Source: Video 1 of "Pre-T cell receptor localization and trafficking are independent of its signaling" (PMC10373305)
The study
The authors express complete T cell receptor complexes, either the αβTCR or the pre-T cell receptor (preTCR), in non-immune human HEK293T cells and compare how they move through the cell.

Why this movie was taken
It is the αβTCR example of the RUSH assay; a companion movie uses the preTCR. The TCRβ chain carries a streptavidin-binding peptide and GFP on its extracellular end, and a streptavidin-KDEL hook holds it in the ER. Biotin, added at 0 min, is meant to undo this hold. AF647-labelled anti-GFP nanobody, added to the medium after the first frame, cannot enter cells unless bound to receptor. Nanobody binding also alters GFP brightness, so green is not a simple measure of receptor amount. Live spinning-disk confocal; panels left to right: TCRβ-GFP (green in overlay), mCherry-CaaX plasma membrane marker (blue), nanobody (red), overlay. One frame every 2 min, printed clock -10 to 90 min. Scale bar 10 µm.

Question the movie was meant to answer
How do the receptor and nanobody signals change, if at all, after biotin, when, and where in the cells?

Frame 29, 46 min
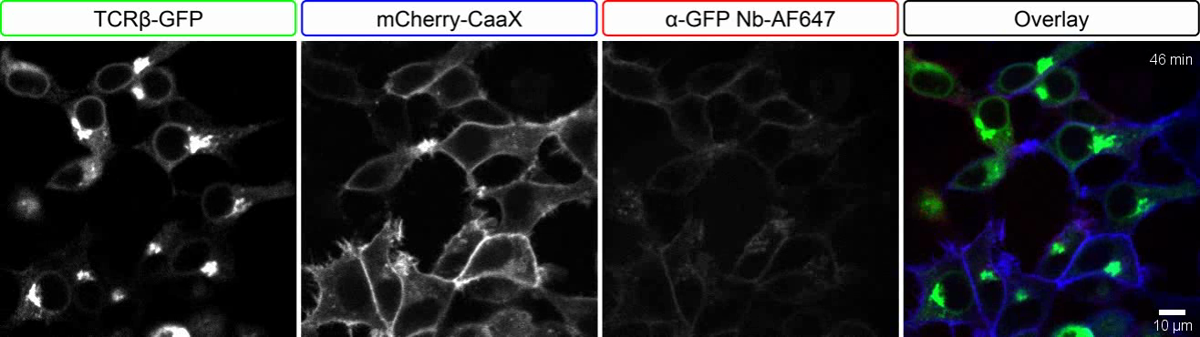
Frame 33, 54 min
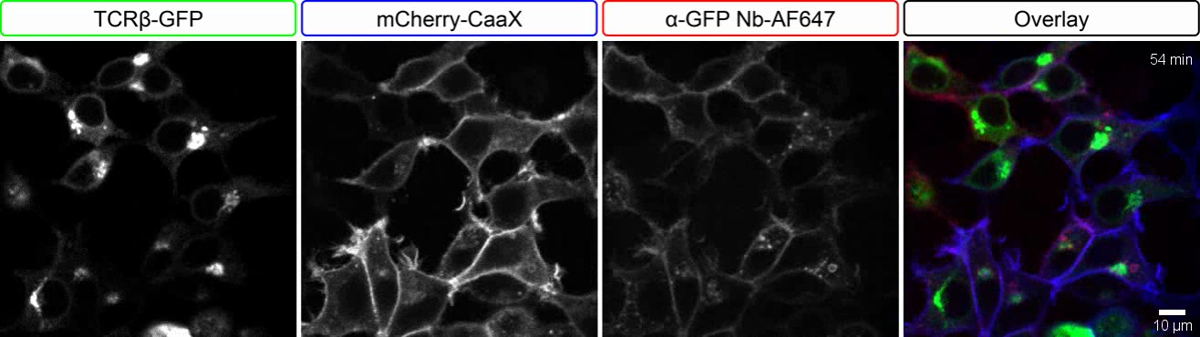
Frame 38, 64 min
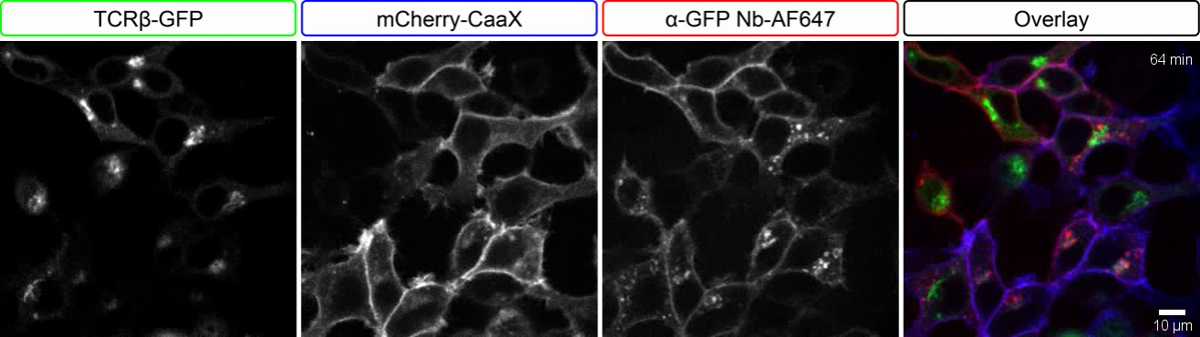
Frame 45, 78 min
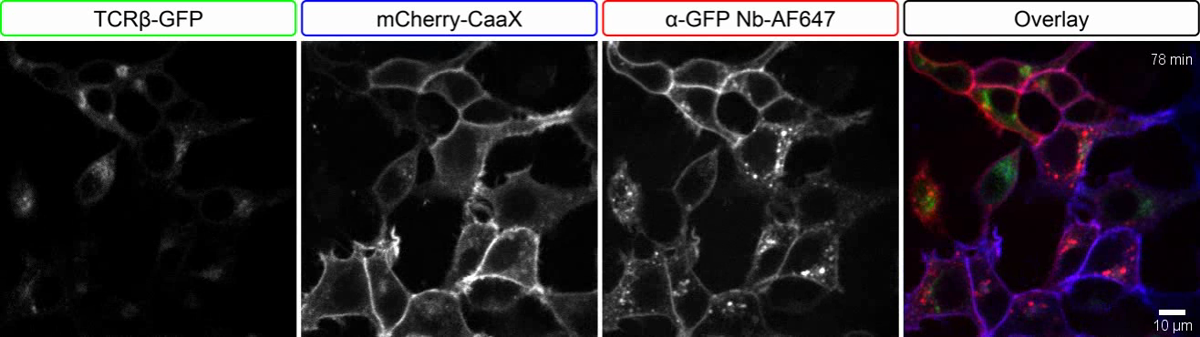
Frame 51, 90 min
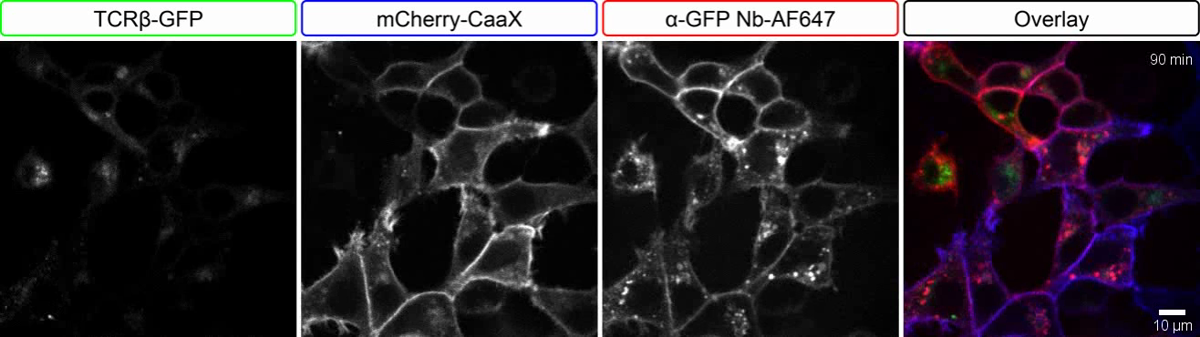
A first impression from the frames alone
Cells differ in how they split receptor between surface and endosomes: some have bright borders and almost no puncta, others dimmer borders and many puncta. Seen: from about 64 min the tailed upper cell and its upper-left neighbours carry some of the strongest nanobody outlines, but very few internal puncta until a spot or two appears in the tailed cell at about 86-90 min. The lower pair and the large-pool cell fill with puncta over the same period. This is not simply a delivery lag, because the puncta-poor cells have plenty of surface label. Inference: uptake may saturate at high receptor load, cells may differ in endocytic capacity, or their surface complexes may differ in composition, for example fewer CD3γ chains carrying the dileucine signal. The subunits are supplied by expression, so composition could vary between cells. Optical section height could also hide puncta.

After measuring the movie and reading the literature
Neighbouring cells differ in internal receptor spots
After a T cell receptor is released to the surface of lab-grown cells, four neighbouring cells of one movie showed few internal receptor spots for about half an hour while six others in the same field were already filling with them.

Receptor released from the ER picks up nanobody at the surface and is then seen in internal spots. The reader saw upper cells with bright outlines and few spots, and others with dimmer outlines and many.

What could not be tested comes first: there are no z-stacks, no surface stripping and no subunit staining, and only one alphabetaTCR RUSH field is available. I did not integrate surface label on free edges alone.

The spot half of the observation holds. From 64 to 90 min the puncta-to-border ratio is 0.005-0.039 in 4 of 4 upper cells and 0.115-0.171 in 6 of 6 others. At 80 min the groups stay apart in 9 of 9 threshold and margin settings. It is a delay: UL and U2 catch up by 90 min, and spots are visible in T and U2 from about 68-80 min.

The border half holds only in part. Contacts double the outline. On free edges T is bright (88), UL is intermediate (65) and U1 is the dimmest cell (44). Nor are there just two classes: cell R, measured but outside the ten, is dim and puncta-poor.

A delivery lag is therefore less likely but not excluded. The border integral for 48-72 min is no lower in upper cells, but by only 2-3% for T and UL over LP1, and it includes contacts. T is the best case against lag: bright on its free edge, cytoplasm in plane, few spots. Golgi emptying does not sort UL and P.

Saturation is weak here: starting GFP does not predict the ratio in ten cells (rho -0.15), and Fig. 4C shows no clear expression trend for the alphabetaTCR. In the preTCR movie the two brightest cells have the lowest ratios, but only A1, 1 of 8, is truly puncta-poor, and values are graded. Membrane-marker level correlates with the ratio (rho 0.70) with one clear exception, L. Composition is untestable.

The best description is a lower net accumulation in endosomes in four cells (inference, about 0.5), cause unknown.

The paper prints the same field (Fig. 3B) and reports field-averaged foci without comment on the difference in the passages I read. Ten searches found no report of this split. Variation between cells in uptake is a familiar kind of phenomenon, so this is a modest case from one field.

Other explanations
1. Delivery lag or lower delivery: about 0.2. For: late catch-up; U1 dim on its free edge; R dim and puncta-poor. Against: T is bright on its free edge (88) yet puncta-poor; UL empties its Golgi early (GFP 59 at frame 38) but stays puncta-poor, P empties late (166) but is puncta-rich.

2. Saturation at high receptor load: about 0.15. For: A1/A2, the brightest-GFP cells of Video 2, have the lowest ratios. Against: in 10 cells of Video 1 starting GFP does not predict the ratio (rho -0.15, p 0.68); Fig. 4C shows no clear trend of alphabetaTCR loss with expression.

3. Focal plane: about 0.2. For: single plane; U1 and U2 have little cytoplasm in section, and UL, U2 and T puncta come and go between frames. Against: T and UL have cytoplasm in plane (300 and 315 px); 0.75 NA air objective, so a thick section (inferred).

4. Subunit composition, for example less CD3gamma: about 0.1, untestable here. For: CD3gamma dileucine motif (PMC9478619 abstract); CD3 chains are on separate plasmids in the BfA assay. Against: preTCR antibody uptake needs all components (Fig. S2A legend).

5. Membrane-marker dose: mCherry border correlates with the ratio (rho 0.70, p 0.025), but L has the lowest mCherry (about 11) and is puncta-rich. Not excluded.

6. Doubled borders at contacts: real and inflates upper borders; cannot remove puncta.

Rivals can act together, so the figures are not exclusive.

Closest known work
Nearest paper opened: PMC10373305 (source). Same: the same cells, nanobody uptake, foci counts, surface loss by expression bin. Left as new: a per-cell comparison of spots and border in one field (10 cells).

PMC12708715 (searched by keyword; only the abstract passage returned): biotin methyl ester gives prompt, uniform RUSH release in all cells, implying uneven release with biotin; supports the lag rival, does not treat the surface/endosome split.

PMC11169823 (searched by keyword for internalisation, no match; abstract): CD3zeta limits TCR surface level.

Not opened, abstract only: PMC9478619 (CD3gamma dileucine and PMA-induced down-regulation); PMC5913236 (TCR uptake after triggering).

Ten searches returned no paper on this split. That cells vary in endocytosis is general knowledge I did not retrieve in print here.

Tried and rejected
- Pre-biotin GFP granularity as predictor: none (rho 0.05).
- Starting GFP: none (rho -0.15).
- Golgi clearance order: fails for UL and P.
- Ratio against border (rho about -0.75): partly built in, since border is the denominator. Raw border against puncta is weaker and fades: rho -0.67 p 0.03 (frame 38), -0.61 p 0.06 (42, 46), -0.33 p 0.35 (51).
- Puncta before surface label: in the lower pair faint borders come first or together with spots; L is too blurred to judge.
- Video 2 as a full repeat: rejected, 1 of 8 cells is both bright-bordered and puncta-poor.
- First ratio script crashed, rerun as a check.

